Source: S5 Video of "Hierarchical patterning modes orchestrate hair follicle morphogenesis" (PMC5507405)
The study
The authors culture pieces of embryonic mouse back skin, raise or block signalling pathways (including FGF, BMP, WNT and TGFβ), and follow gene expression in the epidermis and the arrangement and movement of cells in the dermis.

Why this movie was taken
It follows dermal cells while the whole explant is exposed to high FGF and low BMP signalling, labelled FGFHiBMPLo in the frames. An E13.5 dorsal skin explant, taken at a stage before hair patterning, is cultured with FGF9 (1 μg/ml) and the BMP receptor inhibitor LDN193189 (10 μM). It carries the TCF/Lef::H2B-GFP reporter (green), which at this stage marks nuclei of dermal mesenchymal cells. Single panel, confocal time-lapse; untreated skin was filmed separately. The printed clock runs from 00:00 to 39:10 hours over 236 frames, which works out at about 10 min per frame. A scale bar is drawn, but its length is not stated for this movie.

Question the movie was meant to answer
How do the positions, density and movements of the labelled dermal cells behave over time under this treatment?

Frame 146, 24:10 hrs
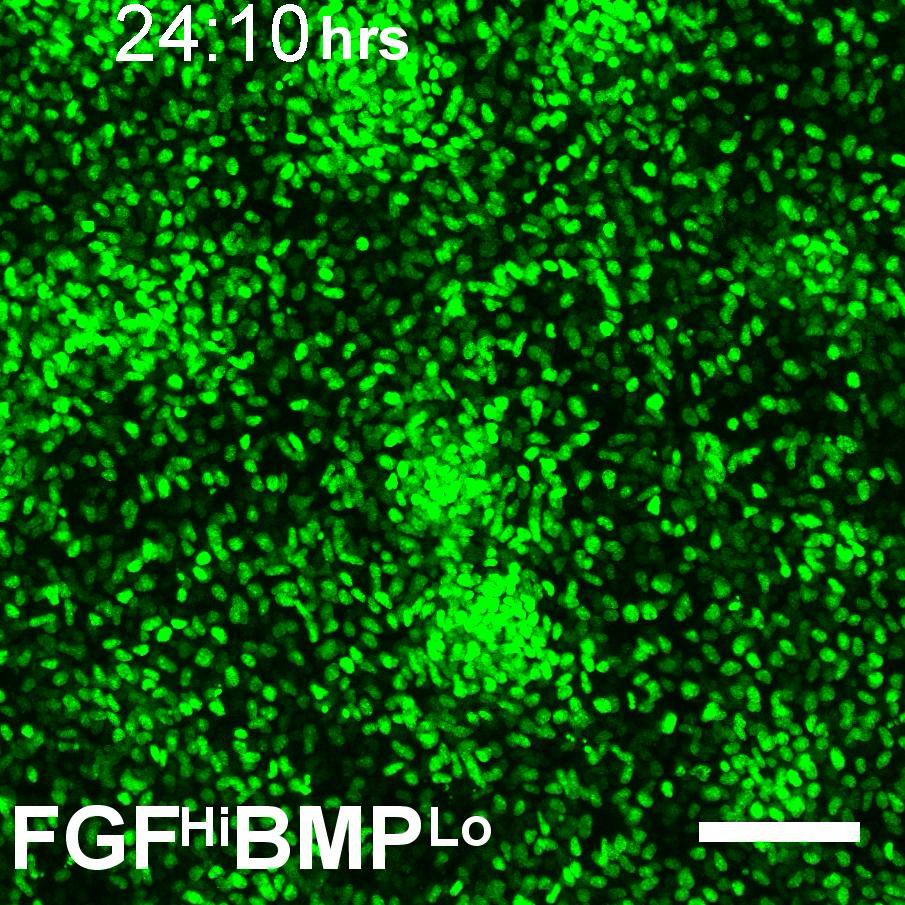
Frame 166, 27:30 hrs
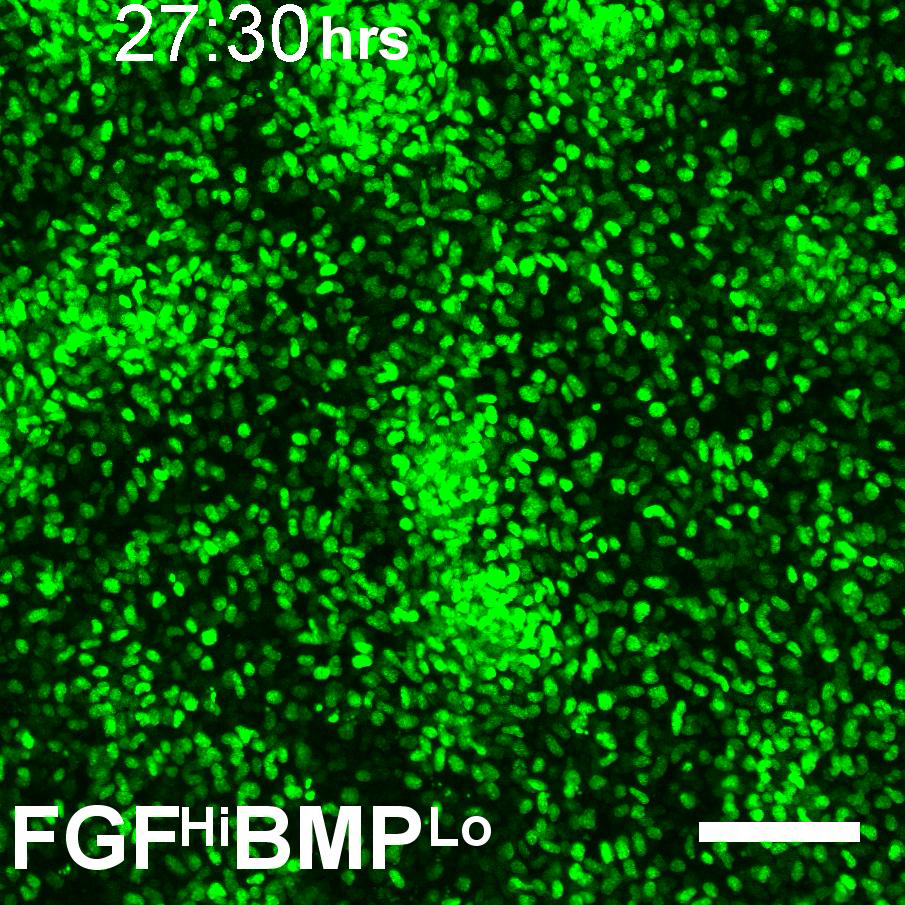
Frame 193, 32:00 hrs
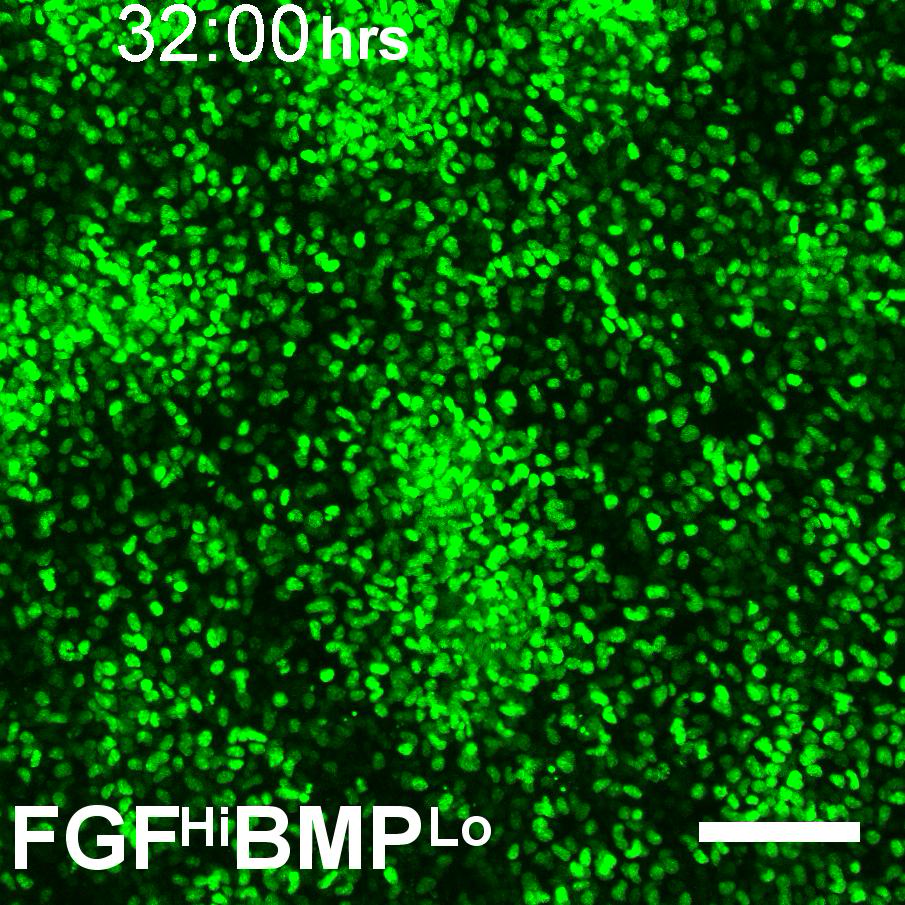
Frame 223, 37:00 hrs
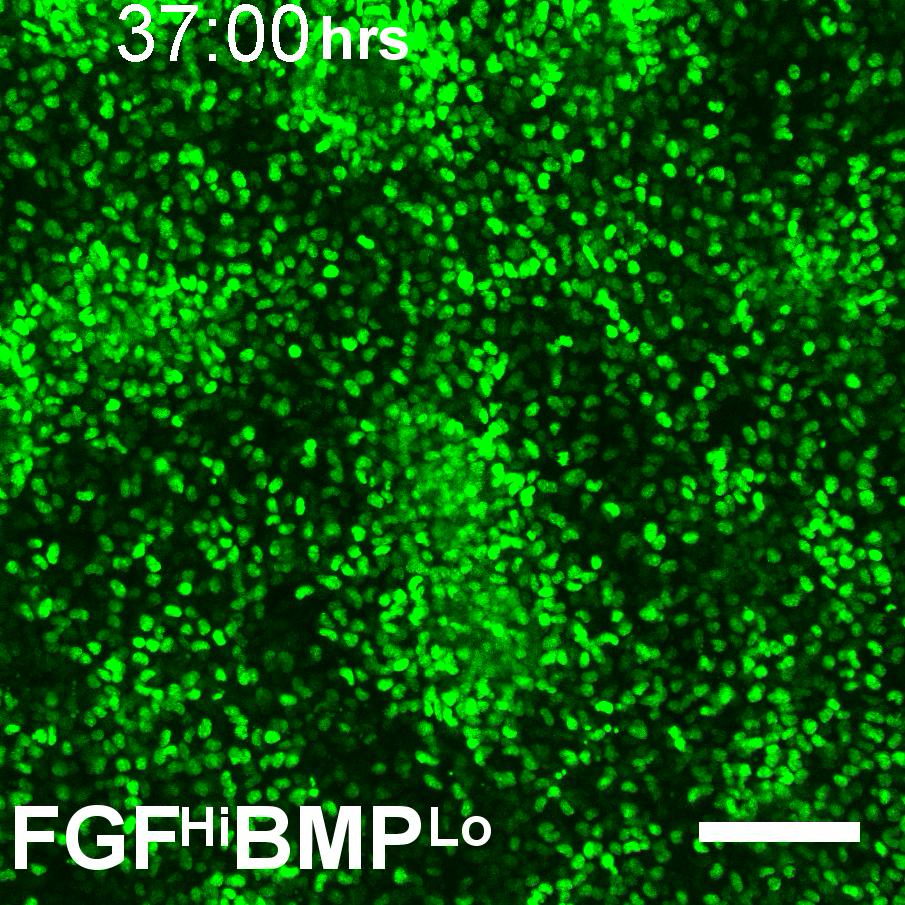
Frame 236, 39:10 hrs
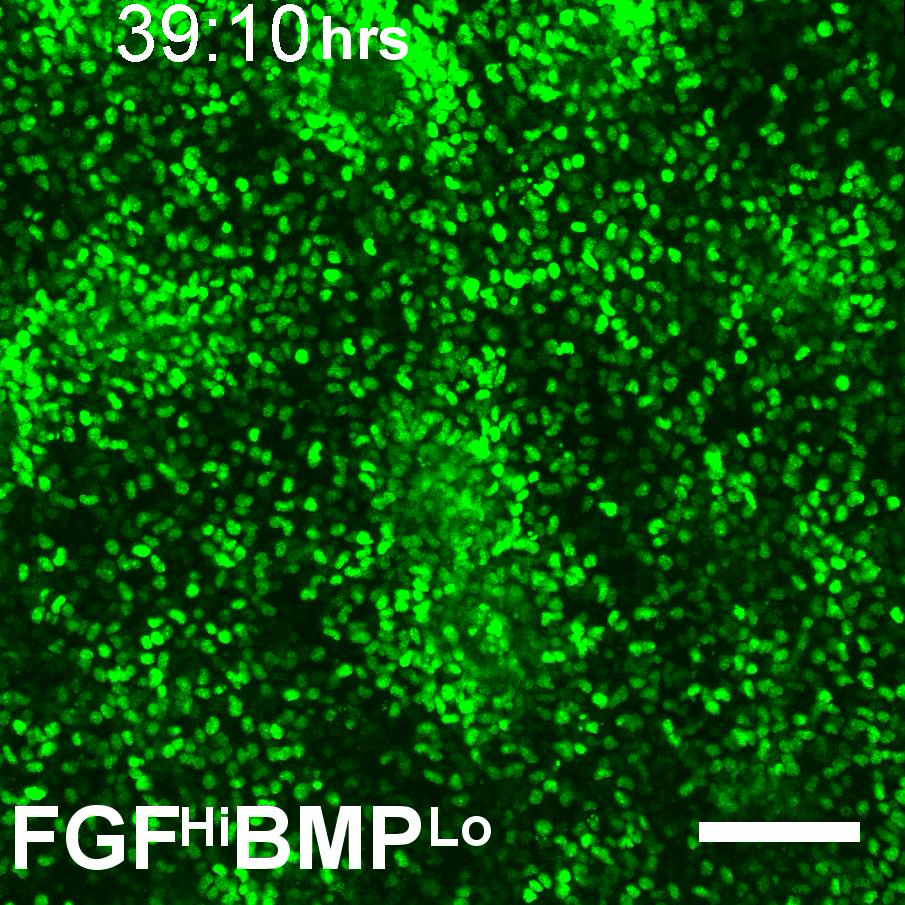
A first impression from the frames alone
Packed aggregates develop a dim, hazy core inside a rim of bright, distinct nuclei. Seen: the cores lose sharp nuclei while flanking nuclei stay bright, and by about 35:40 the upper-margin aggregate has a smooth, dim centre inside a partial ring. Dispersed nuclei stay crisp, so a focus shift of the whole explant is unlikely. Inference: core cells may be lowering TCF/Lef reporter expression, which would mean an inside-outside difference within mesenchyme. They may instead be mounding out of the plane, or unlabelled epidermis may be entering it. H2B-GFP is long-lived, so rapid loss of signal from non-dividing cells would favour displacement over transcriptional shutdown.

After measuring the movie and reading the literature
Packed skin-cell clusters lose their bright centres
In drug-treated mouse skin, three of five crowded clusters of labelled dermal cells lose about a third of their central brightness late in the film, and one becomes dimmer inside than at its rim; this looks like what ordinary hair-forming clusters do, and its cause is not settled.

What is missing comes first: there is no z-stack, epidermal marker or second confocal film of treated skin, so no cause can be shown.

Dermal cells in skin given high FGF and low BMP signalling gather into broad aggregates. Late in the film, 3 of 5 measured aggregates lose about a third of their core brightness, more than at least 97% of random sites in the same film; the left (percentile 6.5) and right (25) ones do not pass. Only the upper-margin aggregate, 1 of 5, ends dimmer inside than at its rim (106 against 126), and only there does loss of sharp nuclei exceed chance. Its smooth dim patch between frames 202 and 236 is plain to the eye. The whole frame also grows hazier, bright starting points may regress, and no correction was made for several sites, so the effect is real but modest. An earlier set of measurements on the central pair was off-centre and is replaced.

The same look is normal in untreated skin: 4 of 4 large S1 condensates lose half or more of their core brightness and form a bright cap beside a dark disc. The paper's S9 figure shows this form and sections of placode downgrowth. Opening S5B changed my view of novelty: at 72 h in the same treatment, a few aggregates already appear as rings or caps around dark holes, though the legend does not mention them.

I therefore favour tissue shape change moving core nuclei out of the imaged depth (60%), with late epidermal entry (35%) somewhat ahead of mesenchyme mounding alone (25%). Against epidermal entry, placodes were absent at 27 h, and rim nuclei do not clearly wrap around the core as in S1. Flow around the upper core stays inward at 30-60 px but turns outward inside 30 px, so sideways pushing is possible.

Reporter loss (20%) is not refuted. I had used S4 to argue against it, but with peaks chosen early, 5 of 12 FGF9+LDN cores end below their rims and 7 of 12 dim, and the same measure misses most S1 hollows. Bright caps at 72 h and label stability speak against it. Imaging contrast loss gets 20%.

Seen: local core loss in 3 of 5 aggregates, one hollow. Untested: depth, epidermis, reporter state. Nearest known result: the source paper's own S5B and S9. What remains new is the timing in one film, so interest is low. A z-stack with an epidermal marker at 36-40 h would decide.

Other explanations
Core cells lower TCF/Lef reporter expression, about 20%. For: individual nuclei look dimmer before they vanish (frames 206-222); in S4 FGF9+LDN the mean core falls 103 to 93 and 7 of 12 cores dim. Against: aggregates retain bright caps at 72 h (S5B) and stay bright in S6 (E12.5 skin); H2B-GFP is stable (established knowledge). Not refuted: my S4 test cannot decide. With peaks chosen at mid-time nothing hollowed (0 of 12), but that choice favours bright caps, 6 of 12 FGF9+LDN cores and 6 of 12 ratios still fell, and the same coarse measure found only 1 of 10 S1 sites losing over 25%.
Global contrast loss, drift or scattering with depth, about 20%. For: whole-frame haze rises, pair texture loss is not beyond chance. Against: brightness loss is local to cores.
Core cell death: not tested; no fragments noticed in the hole.

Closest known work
PMC5507405 (source; opened in passages, checks, and figures): nearest. Same reporter and treatment; S5B already pictures hollow or capped treated aggregates at 72 h, S9 explains the control form. Left as new: only the timing in one movie (core loss from about 30 h, one hollow by about 35 h).
PMC10553821 (opened by keyword): same reporter in explants, planar movement and mitosis at all depths; the returned passages do not address treated aggregates.
PMC6107334 (opened by keyword): directed migration to the placode, FGF9 promotes condensation; no hollow core in the returned passages.
PMC13226717 (opened by keyword): feather condensates protrude vertically; different animal and no FGF/BMP treatment.
Two searches on mesenchyme-driven folding returned nothing relevant.

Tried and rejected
S4 as a depth-versus-reporter test: withdrawn; early-picked peaks reverse part of the first result and the measure misses most S1 hollows. Central-pair values from misplaced centres: replaced by a check. Haze index: rises almost everywhere, not specific to aggregates. Radial flow: S1 comparison completed, does not discriminate. Concentric rims: strong in S1 outer rims, inner rims at the 91st-98th percentile late on (1 of 4 above the 95th); not shown in the treated movie. Whole-explant focus shift as sole cause: not supported because the fall is local.

